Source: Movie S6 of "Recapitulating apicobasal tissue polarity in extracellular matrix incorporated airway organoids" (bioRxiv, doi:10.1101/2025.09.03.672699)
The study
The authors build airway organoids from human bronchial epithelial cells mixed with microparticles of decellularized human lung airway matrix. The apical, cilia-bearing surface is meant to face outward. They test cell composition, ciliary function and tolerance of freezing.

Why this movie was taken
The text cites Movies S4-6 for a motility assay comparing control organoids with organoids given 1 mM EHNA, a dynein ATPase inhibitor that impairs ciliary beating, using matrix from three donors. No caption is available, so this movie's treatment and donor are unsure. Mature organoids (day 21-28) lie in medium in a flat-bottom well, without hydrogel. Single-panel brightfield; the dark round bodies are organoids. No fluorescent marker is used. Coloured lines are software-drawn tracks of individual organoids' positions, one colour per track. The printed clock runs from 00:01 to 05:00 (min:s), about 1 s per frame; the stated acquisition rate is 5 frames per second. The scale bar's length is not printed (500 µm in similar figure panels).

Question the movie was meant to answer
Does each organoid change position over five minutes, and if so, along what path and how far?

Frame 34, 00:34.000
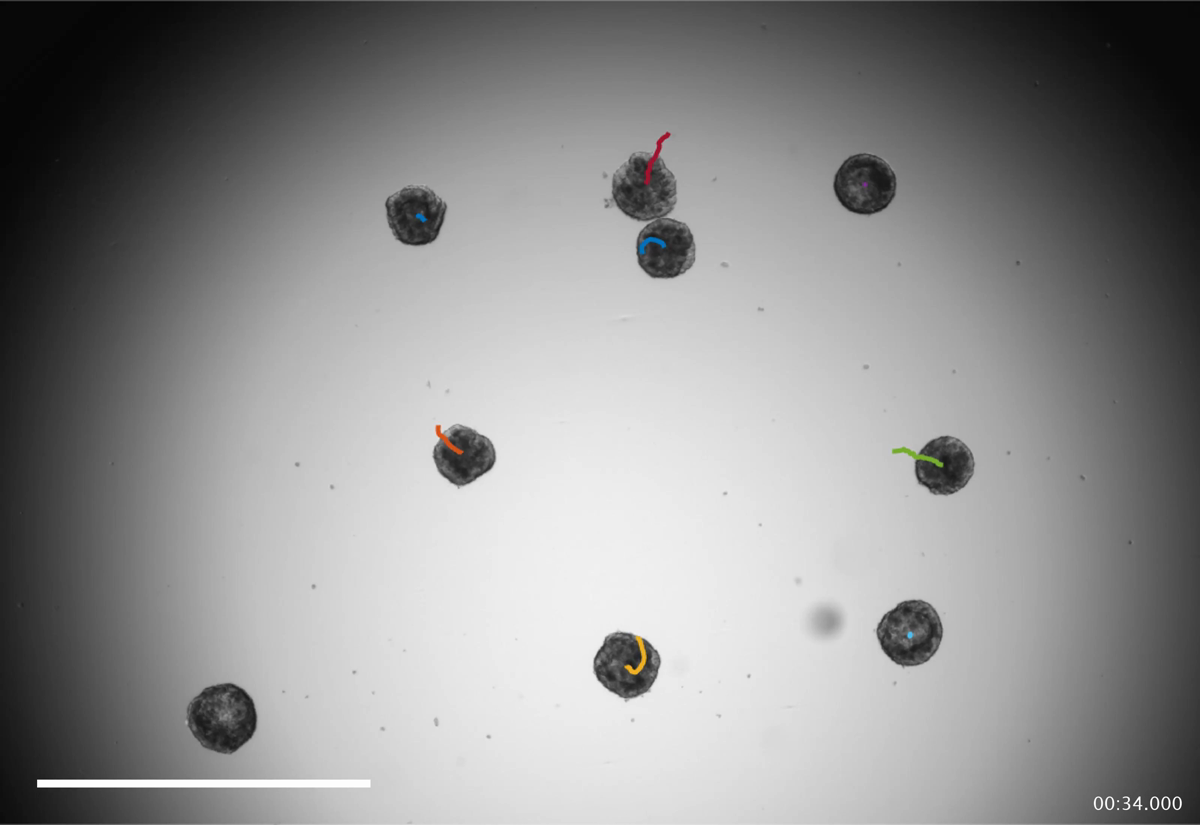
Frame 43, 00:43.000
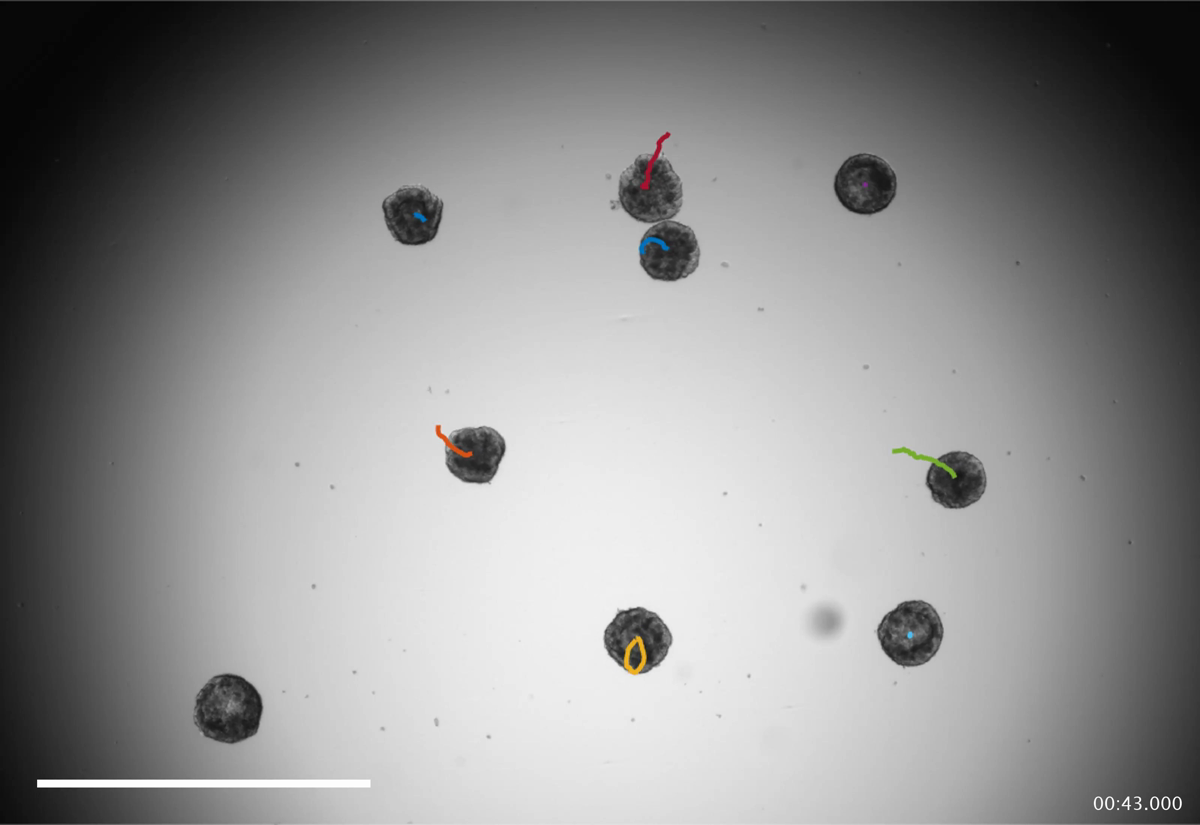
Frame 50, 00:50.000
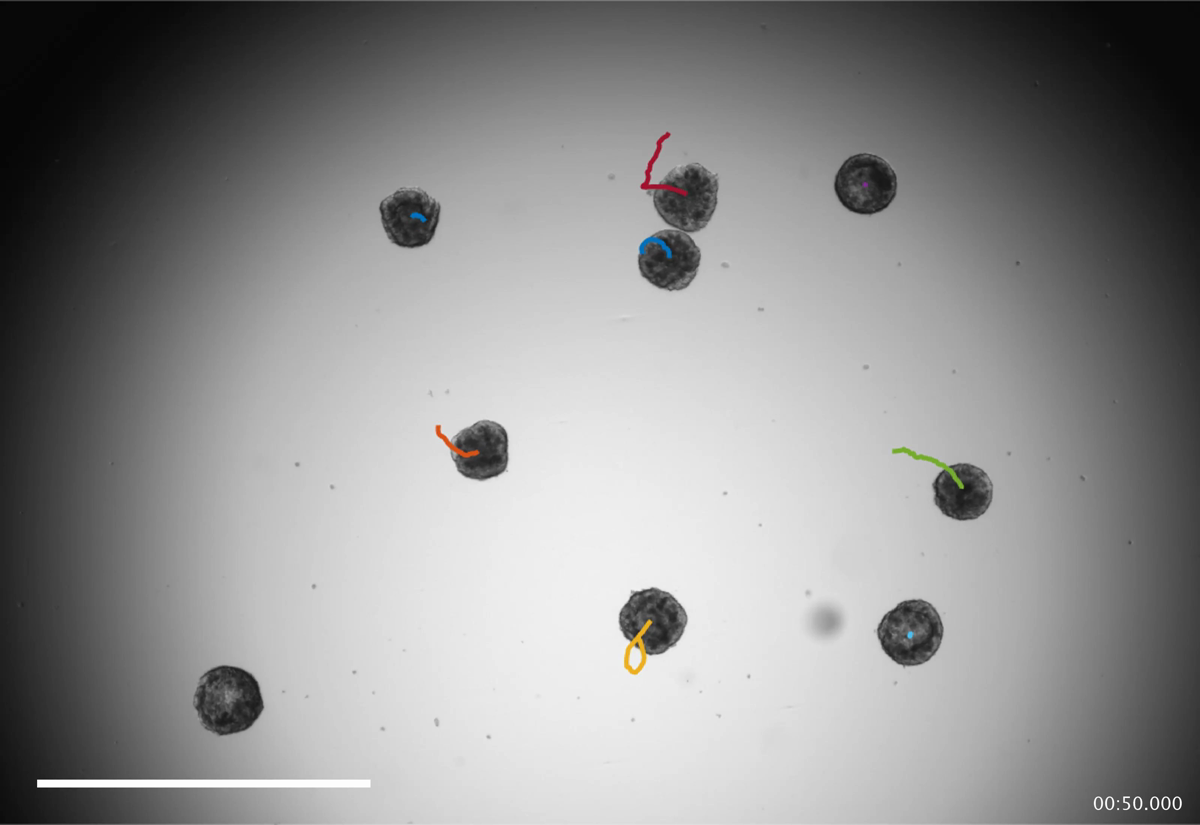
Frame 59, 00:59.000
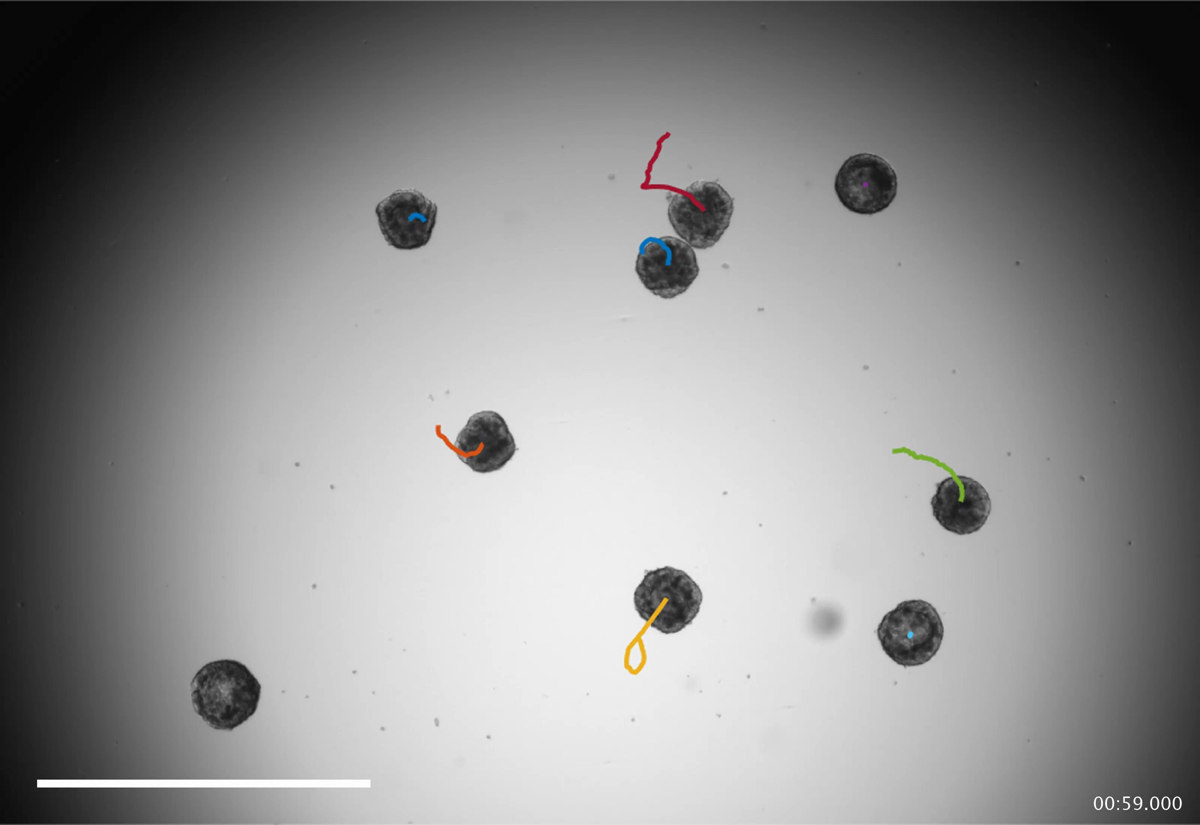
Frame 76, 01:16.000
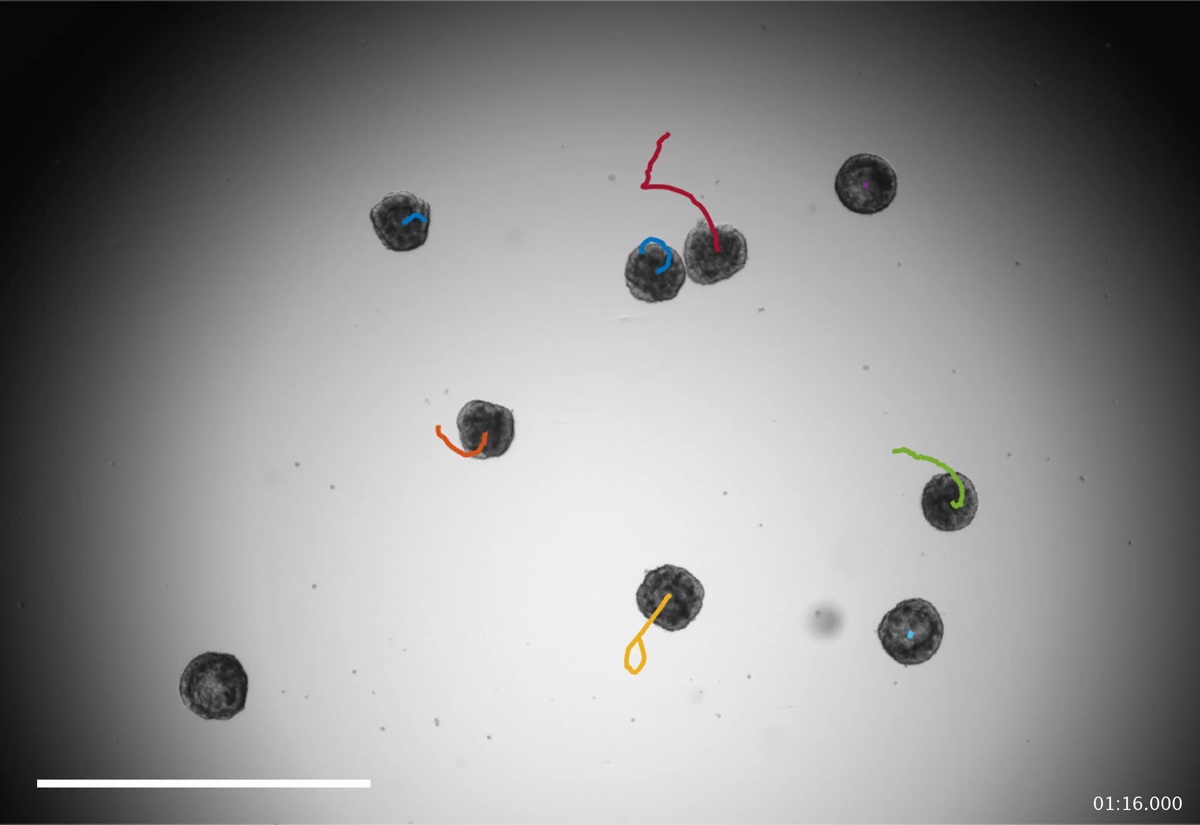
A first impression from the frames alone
Two organoids lock into one rigid swimmer within seconds of contact; the ragged one's spin reverses. Seen: alone, the ragged organoid turned counterclockwise and its neighbour clockwise. After contact and a stall of about 10 s, both bodies and the line between centres turned clockwise by matching angles (roughly 230° in all). The same faces stayed opposed through the turn and the later straight swim, until the field edge. Known: free-swimming ciliated bodies that meet can roll, slip or orbit, so matched rotation is a strict sign of a non-slipping contact. Inference: two outward ciliated surfaces adhered almost at once, probably through mucus, tangled cilia or shed material. Apical-out epithelium is expected to resist sticking. This could be an early step of organoid fusion, and it makes the two tracks non-independent.

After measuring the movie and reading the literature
Two colliding airway organoids lock and swim together
Two cilia-covered mini-airways spinning in opposite directions bumped together, stopped turning against each other within seconds and then moved almost as one body for about three minutes; this immediate locking was seen in only one of five measured touching pairs, and the others slid or rolled first or came apart.

What is untested comes first: no force, flow, mucolytic or staining test can be made on these movies, so the nature of the contact is inferred. And the headline event, locking at once on contact, was found in 1 of 5 measured pairs.

That pair, in Movie S6, is real. I registered the mottling of each body frame by frame, masking the drawn tracks. The method recovered a synthetic 38° turn as 38.25°, and a stationary organoid gave -0.9° over the whole movie. Before contact the ragged organoid spun counterclockwise at 2.0°/s and its neighbour clockwise at 3.25°/s. At f25-29 both stopped turning relative to the line joining them. From f34 to f214 that line turned 228°, the ragged body 230° and the neighbour 236°, at a distance of 59.4 ± 0.6 px. A second tracker agreed. Two corrections: the locked pair first turned about 11° counterclockwise, and the neighbour crept about 10° early on, so it was nearly, not perfectly, rigid. The ragged body's spin did reverse.

Two counter-rotating spheres can mesh like gears, so a merely non-slipping contact need not stop them. Losing both spins suggests a patch that resists rolling too. For this pair I put a weak bond at about 70%. Mucus, tangled cilia or shed matter is not visible, and the tuft sits beside the contact. There is no evidence for fusion.

The other pairs argue against sticking as a rule. In S8 the line turned 93° while one body turned only 26°, and the slipping body later changed; only from f240 did both follow the line to within about 2°. In S7 one pair slipped, then locked for about 40 s; another touched for about 15 s, slipped up to 51° and left. An S10 pair slid widely, with poor tracking, and another parted. So near-rigid locking occurred at some time in 3 of 5 measured pairs.

Treatment may matter. S5 matches the EHNA panel of Fig 5C, and S6's mean speed, 1.5 or 3.0 µm/s depending on the bar length, resembles the EHNA groups. Weakened cilia could leave a weak bond unbroken; yet the doublet swam faster than either organoid alone.

Figs 5 and 6 and the passages read describe single-organoid tracks and do not discuss contacts; touching organoids would give non-independent points. Anthrobot work already reports that ciliated airway spheroids self-aggregate and fuse. Left as new is the second-scale locking of one pair, and its contrast with pairs that slide or part.

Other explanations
1. Contact with hydrodynamic and steric trapping, no adhesion (about 22%). For: other pairs slide in contact for over 100 s at constant distance (S8), so staying together does not require locking. Against: in S6 both spins relative to the line vanish together and stay gone in three motion states. No force test separates this from a bond.

2. Non-slipping friction without rolling resistance (about 8%). Against: initial spins were opposite, so gear-like rolling was allowed; it is not seen.

3. Mechanical interlocking of the ragged fringe or debris (a form of bond, included in the 70%). The visible tuft lies to the side of the contact at f26-46, which counts a little against it as the glue; not excluded.

4. Early organoid fusion. Not supported: two outlines remain, distance is constant, 3 minutes is too short to tell, and pairs elsewhere separate.

5. Tracking or overlay artefact. Excluded for S6: overlay masked, synthetic and stationary controls passed, two trackers agree.

6. Stage drift or bulk flow. Excluded as the main cause: one organoid in the same field moved about 0.01 px/s while the pair moved at 3.4 px/s.

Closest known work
Nearest, opened: PMC10811512 (Anthrobots, by keyword): human airway ciliated spheroids confined in a small dish randomly self-aggregate and 'fuse to form larger structures'; collisions are suggested as a cause of movement-type changes. Same: airway-derived cilia-out bodies joining after contact. What is left as new: the second-by-second record of one pair losing opposite spins within about 4 s and turning as one body, and the sliding, late-locking and separating pairs beside it.
PMC12376695 (Anthrobot life cycle, opened): merging of spheroids during growth in Matrigel; different stage.
PMC13507971 (same platform's protocol, opened): Tween-20 helps stop organoids adhering to the tube wall; multi-aggregates at seeding; passages read have no organoid-to-organoid locking.
PMC7616083 (choanoflagellate colonies, abstract only, not opened): adhered swimmers moved by summed propulsion; permanent colonies.
The earlier rotating apical-out airway organoid paper (believed to be source ref 18) was searched for and not found, so it was not checked.

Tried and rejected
The first tracker lost fast organoids and timed out on other movies; replaced by a velocity-predicting version. In S7 and S10 some tracks still fail (S7 'orange' lost at f143; S10 top pair correlation down to 0.62), so early-contact angles there are rough; the S7 late pair was re-seeded at f150. The S8 red-blue track failed and was not used. S10 green-light blue and the S7 triplet were judged by eye, without rotation measurement. Contacts were found on sampled frames, so counts are of measured pairs, not a contact rate. Out-of-plane rotation was not measured. No caption gives S6's treatment; EHNA is inferred.

